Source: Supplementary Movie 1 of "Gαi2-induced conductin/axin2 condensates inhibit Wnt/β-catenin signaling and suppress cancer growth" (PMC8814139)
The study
The authors work on conductin (axin2), a scaffold protein of the Wnt/β-catenin pathway, in cultured human cells. They ask whether G-protein α subunits, in particular Gαi2, affect how conductin is distributed in the cell and how active it is, and whether drugs acting through G-protein-coupled receptors do the same.

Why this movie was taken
It follows living cells after adding guanabenz (GBZ, 100 µM), an agonist of α2-adrenoceptors, which are receptors that activate Gαi signalling. The cells are U2OS cells (human) stably expressing GFP-tagged conductin. There is a single panel in greyscale; brightness is GFP fluorescence, so it reports where conductin is and how concentrated it is. Time-lapse microscopy, 40× oil objective, 23-24 °C, constant exposure, one image every 3 min, covering 96 min after the start of treatment. Each distinct image is held for several video frames (about 32 distinct images in 126 frames). No clock or scale bar is evident in the first and last frames.

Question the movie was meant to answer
Does the distribution of conductin within the cells change during guanabenz treatment, and if so, when, where and how?

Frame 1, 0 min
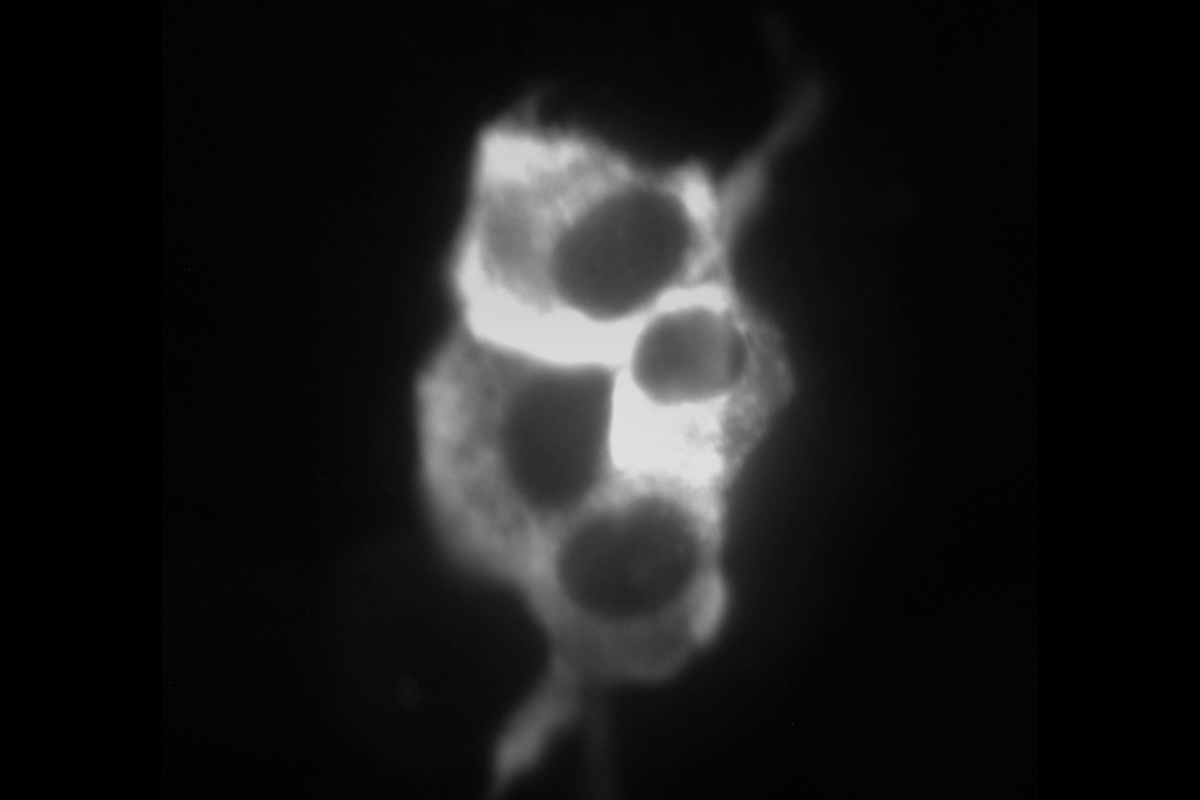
These U2OS cells carry conductin (axin2), a scaffold that holds APC, GSK3 and CK1 together with β-catenin so that β-catenin is phosphorylated and sent for degradation. Wnt signalling restrains this complex, and β-catenin in turn induces conductin, giving negative feedback. From other work, axin-family scaffolds work best when their DIX domains link head to tail into polymers, which appear as cytoplasmic puncta. Conductin usually polymerizes poorly and stays diffuse, a property attributed to its RGS domain, the type of domain that in other proteins binds Gα subunits. Guanabenz should activate Gαi through α2-adrenoceptors, if these cells have enough of them, and the movie asks whether conductin then redistributes.

At the start, GFP-conductin fills the cytoplasm of a tight group of at least four cells and extends into their thin processes, while the nuclei stand out as dark ovals because they hold far less of it. The upper and central cells appear to contain much more conductin than their left and lower neighbours, probably from uneven expression, although thicker cytoplasm also looks brighter in widefield. The cytoplasm is mottled in places, most clearly beside the central nucleus, but I see no distinct population of puncta. Conductin therefore looks mainly diffuse, though near-saturated signal could hide small assemblies in the brightest regions.

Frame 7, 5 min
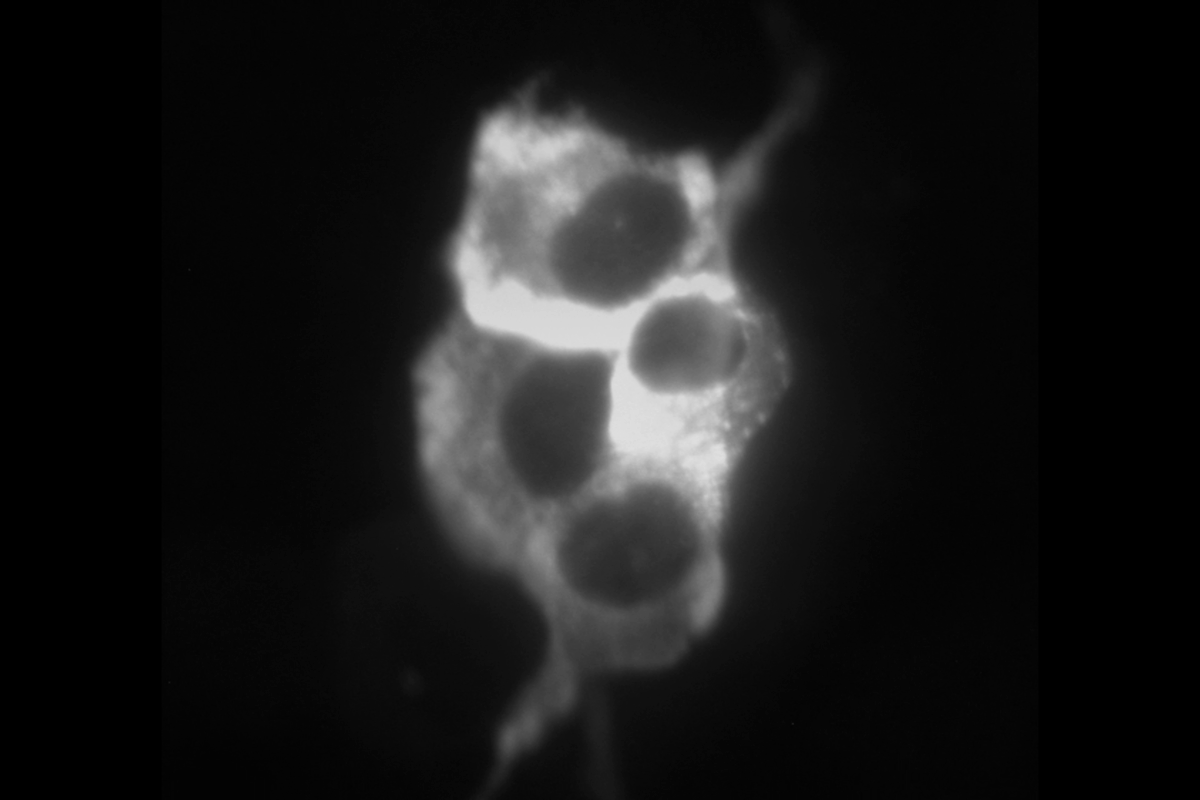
Conductin may be starting to gather into small assemblies in the central cell. In the thin cytoplasm on the outer side of its nucleus, the earlier mottling has sharpened into discrete GFP-conductin dots, faint by about 2 min and clearer by 5 min. Nearby, the uniformly bright cytoplasm below the nucleus has become grainy along its outer side. If this is polymerization, existing diffuse protein is probably being recruited, because a few minutes is too short for new synthesis to account for it. Receptor and Gαi signalling could act this fast, but the movie does not show that step.

The change is local: the upper, left and lower cells keep mostly diffuse conductin. The central cell's high conductin level might favour assembly, while its thin margin makes dots easiest to see. A small focus shift could also contribute, since a speck in the upper nucleus became clearer over the same interval, so growth or spread of the dots would be stronger evidence.

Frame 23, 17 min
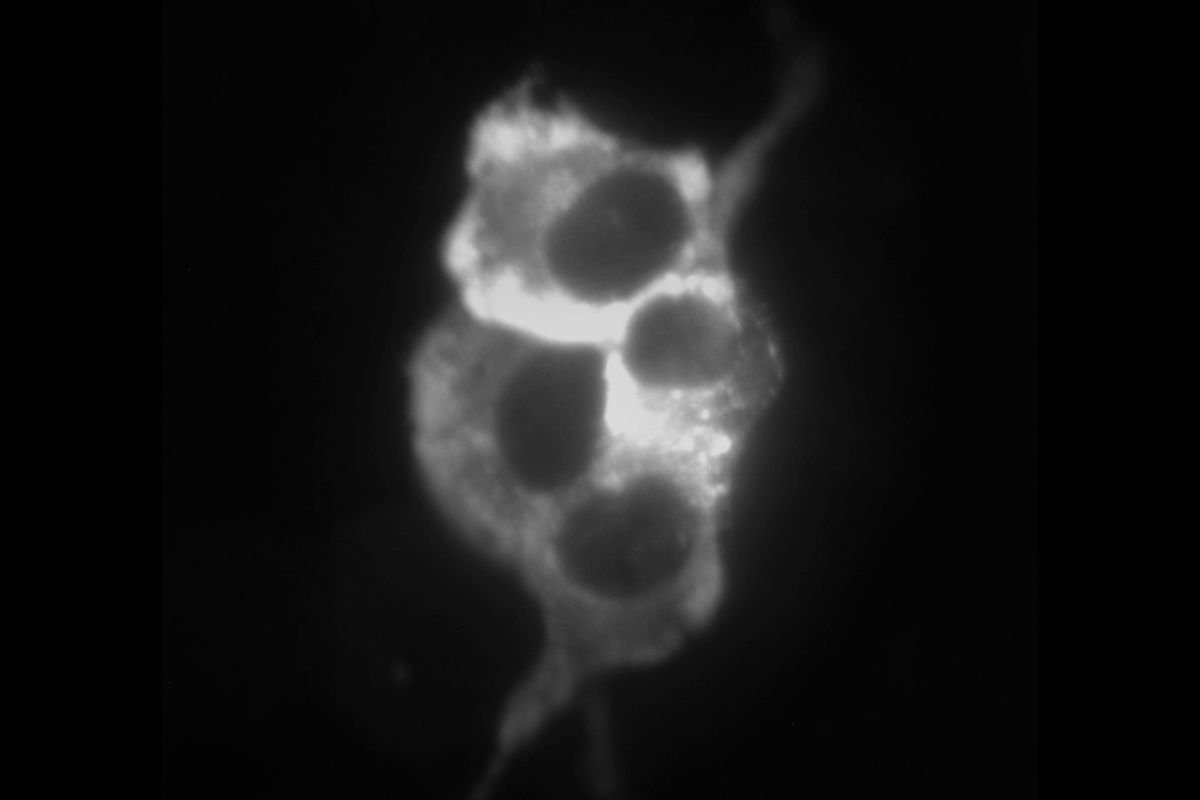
Conductin is now clearly assembling into puncta in the central cell. The almost uniformly bright cytoplasm below its nucleus turns grainier from about 9-11 min, and by 17 min has resolved into separate GFP-conductin spots of different sizes with dimmer cytoplasm between them. The change is gradual and goes from the outer side inward, leaving a continuous bright zone mainly beside the left cell's nucleus. Diffuse conductin is probably being drawn into the assemblies through DIX-mediated polymerization, but the dimmer background does not show this: the left cell, which has no puncta, has already lost about a fifth of its cytoplasmic signal, so bleaching or cell thinning could account for much of the dimming.

A focus change is a less likely explanation for the puncta now, because the speck in the upper nucleus fades while the puncta strengthen. The bright strip above the central nucleus also becomes lumpy, but I cannot tell which cell it belongs to. The upper cell's thick band stays near saturation, and the left and lower cells remain mostly diffuse, so the response is uneven. Whether guanabenz causes it cannot be judged without untreated cells.

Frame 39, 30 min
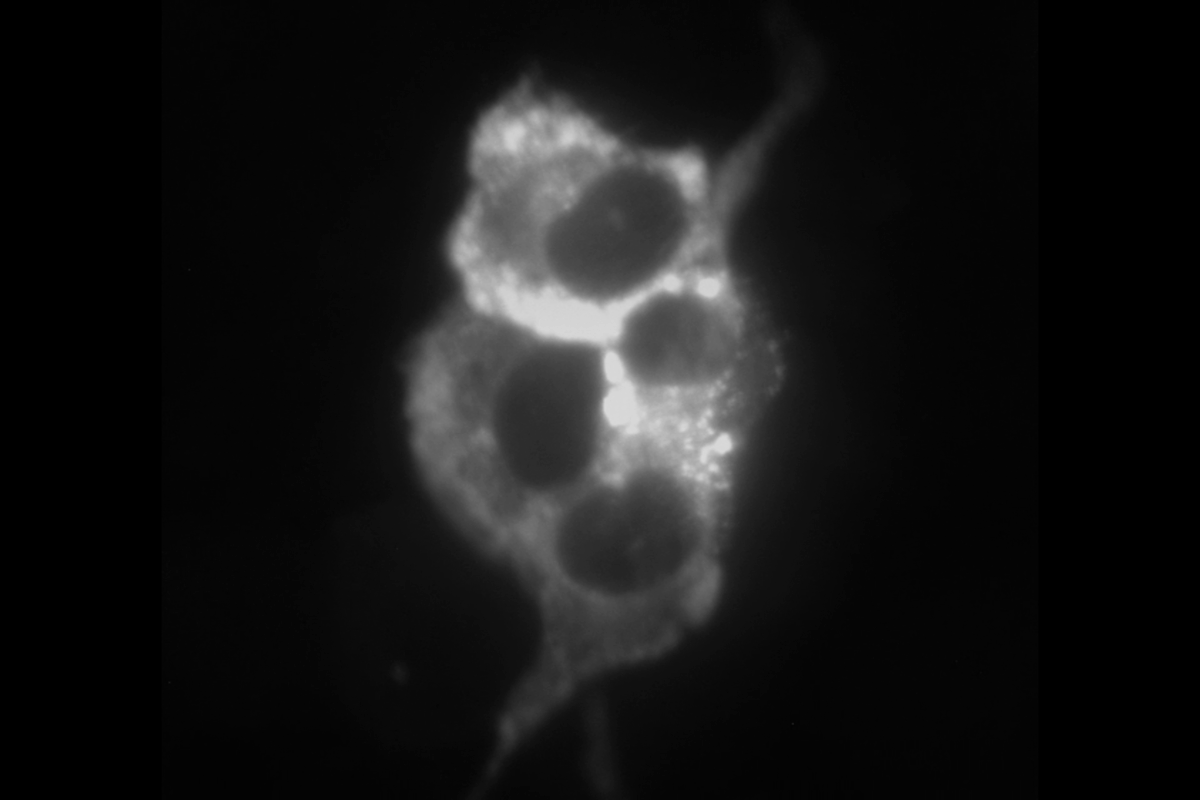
Conductin assembly is now coarsening in the central cell and probably beginning in the upper one. In the central cell, the last continuous bright zone, beside the left cell's nucleus, narrows and splits into two compact GFP-conductin bodies by 27-30 min. The lumpy strip between the upper and central nuclei also resolves, by about 24 min, into two large, rounded bodies, though which of the two cells holds them remains unclear. Small puncta persist in the thin outer cytoplasm, so assembly size may follow how much conductin is locally available. The rounding suggests that small polymers cluster or coalesce into condensate-like bodies, but I cannot resolve individual fusions.

The upper cell responds later: by 28-30 min its upper margin and the outer end of its thick band turn granular, while the band's core stays near saturation. Its nuclear speck is no sharper than at 17 min, so better focus is an unlikely cause of the graininess. The dimmer left and lower cells still hold mostly diffuse conductin. That would fit a concentration threshold for assembly, though expression level alone would not explain the upper cell's delay.

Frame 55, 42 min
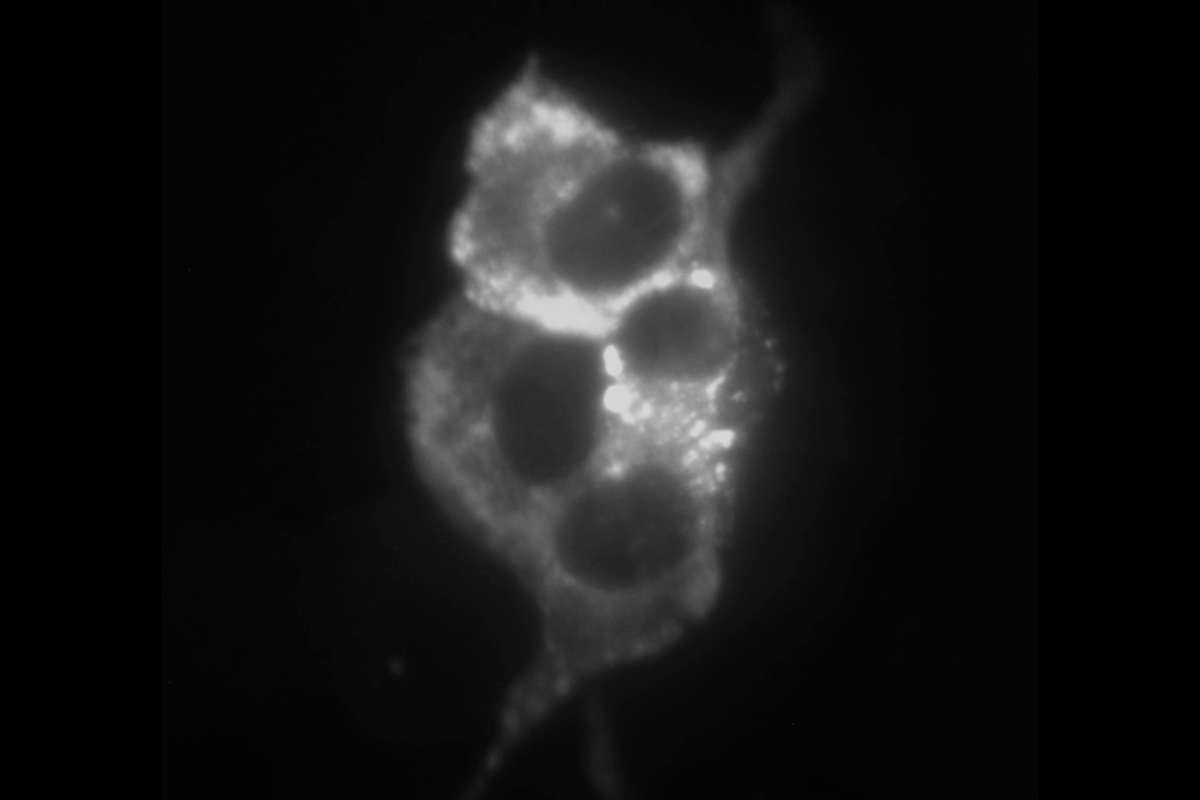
Conductin assembly is spreading through the upper cell while the central cell's assemblies keep coarsening. In the upper cell, the thick band breaks into GFP-conductin grains from its outer end inward, most clearly by 40-42 min, and the near-saturated core shrinks toward the cell junction. The central cell showed the same outside-in order earlier, so the upper cell is probably undergoing the same process with a delay.

In the central cell, several assemblies near the outer edge grow into larger clumps while fine puncta persist between them and the nucleus. The number of resolvable puncta hardly changes, so growth by recruitment or clustering is not yet using up the small ones, or new ones replace them. These clumps are irregular or elongated, which weakens my earlier suggestion of liquid-like rounding. One of the two bodies above the nucleus blurs into the neighbouring strip at about 39 min but can be picked out again at 42 min, so it is more likely shifting than dispersing.

The lower cell's process looks faintly beaded by 42 min, possibly early assembly at lower conductin levels, but sharper focus could contribute. The left cell remains mostly diffuse.

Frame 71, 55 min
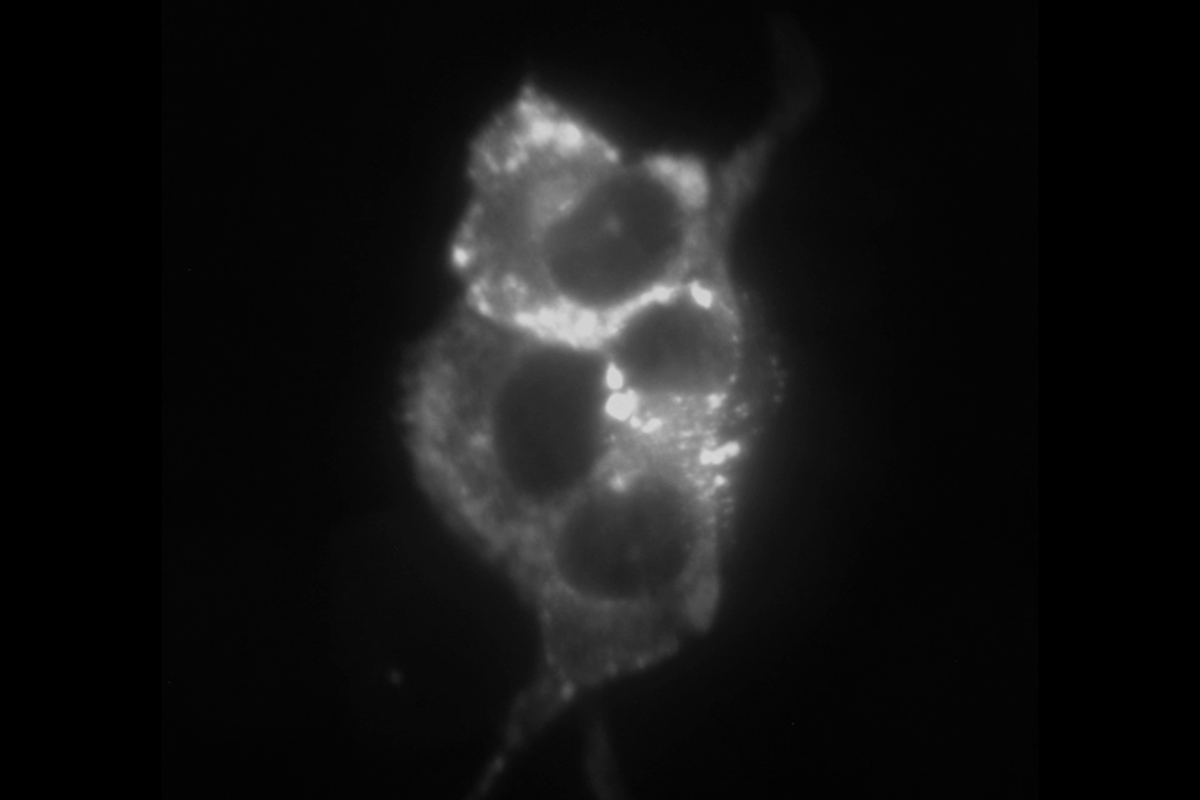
The upper cell's conductin is now moving from fine grains to larger assemblies, the step the central cell took earlier. A patch at its outer margin condenses into one compact GFP-conductin spot by about 49 min, which then persists, and the grainy upper margin gathers into a few bright clumps. By 55 min even the last near-saturated core of the thick band is lumpy, while its outer end has become separate clumps on dimmer cytoplasm. Probably small polymers are clustering and recruiting diffuse conductin. The dimming is weak support, because the left cell's cytoplasm has lost about 40% of its signal with almost no puncta, as bleaching or thinning would produce. The nuclear speck gets no sharper, so better focus is an unlikely cause.

The central cell changes less: its largest bodies stay in place beside the left cell's nucleus, and its outer clumps only rearrange into an elongated row. This suggests stable assemblies and a slowing redistribution. Fine puncta remain at its thin edge, so coarsening is incomplete.

The lower cell now joins in: discrete dots appear along its free margin and at the base of its process from about 46-49 min and persist to 55 min. Its cytoplasm began less than half as bright as the left cell's, yet the left cell is still mostly diffuse, so conductin level does not by itself set the order. Its thin margin may make dots easier to see.

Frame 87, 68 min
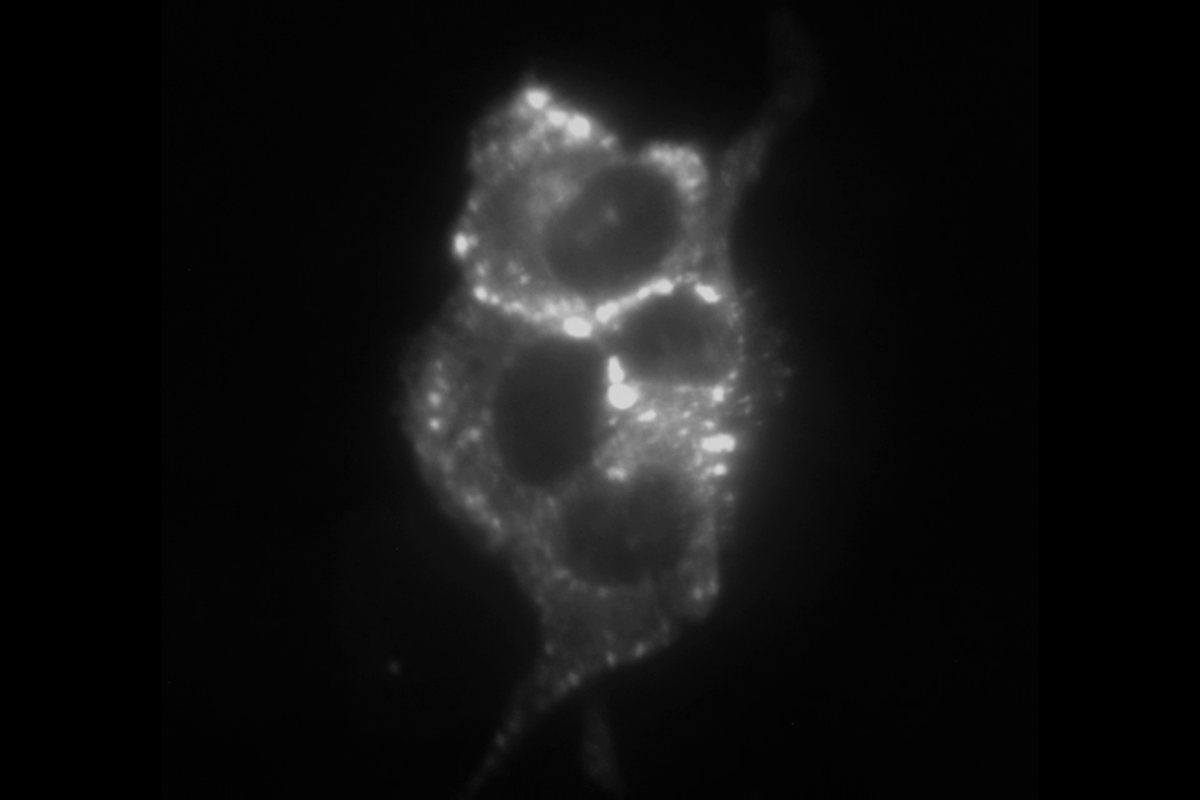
Conductin assembly has now reached all four cells, with the left cell the last to join. Its cytoplasm, mottled at 55 min, develops distinct GFP-conductin spots along its outer side, faint at about 61 min and clear by 65-68 min. These spots grow brighter than the cytoplasm that preceded them while that cytoplasm dims, so conductin is truly being concentrated there and not just left behind by bleaching, although sharper focus may help to show it. The lower cell, which already had dots, gains more along its margin and process. Low conductin therefore does not prevent assembly, which corrects my suggestion that these cells sit below a threshold. Because the dimmest cell went before the left cell, expression level is at most one of the influences on timing, though it probably affects how large puncta grow.

In the upper cell, the last near-saturated core shrinks into a compact body at the junction by 61-68 min, and the margin clumps resolve into three rounded bodies. The cytoplasm around them dims, which recruitment and bleaching would both produce. The strip above the central nucleus also becomes beaded, while the central cell's largest bodies persist. Whether these assemblies degrade β-catenin better is not visible here.

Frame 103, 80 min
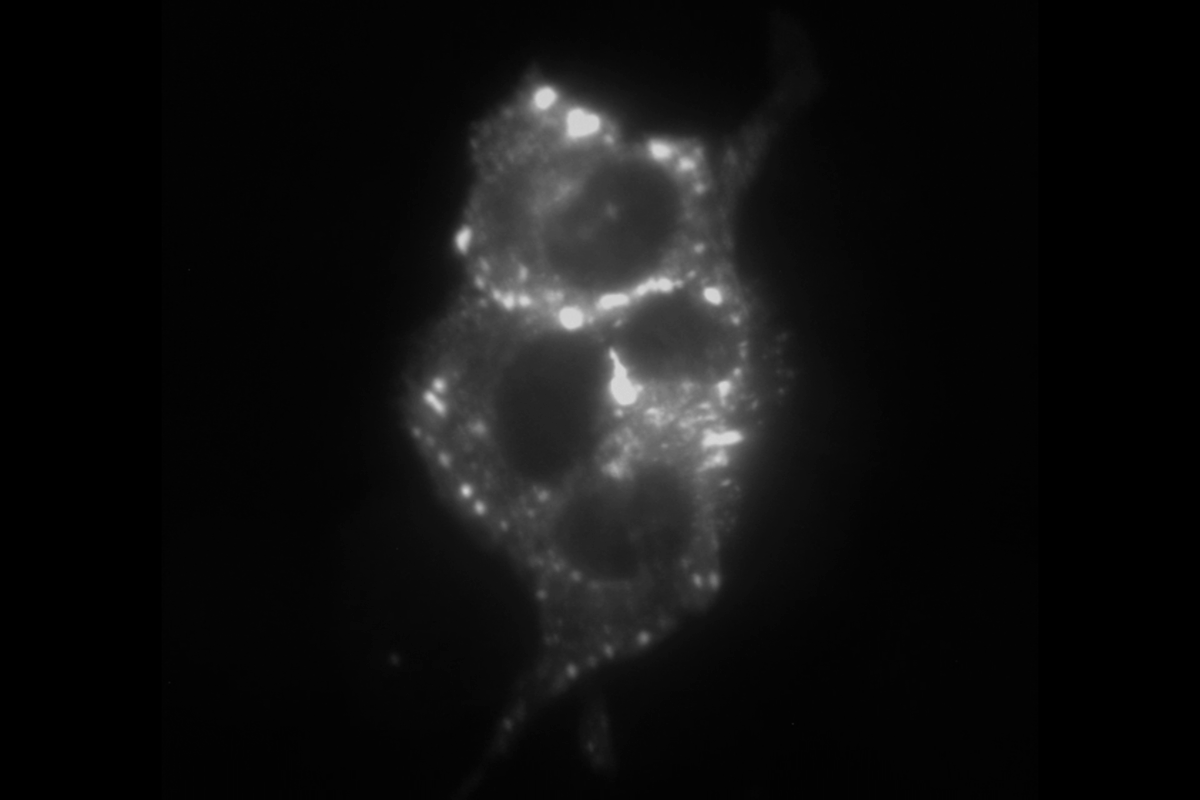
Conductin assemblies are now growing partly by joining one another, which I could not resolve earlier. Of the three bodies on the upper cell's margin, the small middle one merges with its larger neighbour by about 72-74 min, and the product stays together as a bigger body. It is still lobed at 80 min. In the central cell, the two bodies beside the left cell's nucleus become one teardrop with a tapering tail. Incomplete rounding suggests viscous or gel-like polymer clusters rather than freely flowing droplets, although overlap in depth can mimic fusion.

Diffuse or finely grained conductin also keeps condensing: the upper cell's grainy patch near the central cell's process gathers into compact spots by 78 min, and its thick band ends as separate bodies on dimmer cytoplasm. The left cell's puncta sharpen, and two join into a short rod at 80 min. Fine, streaky conductin remains below the central nucleus, so coarsening is still incomplete there.

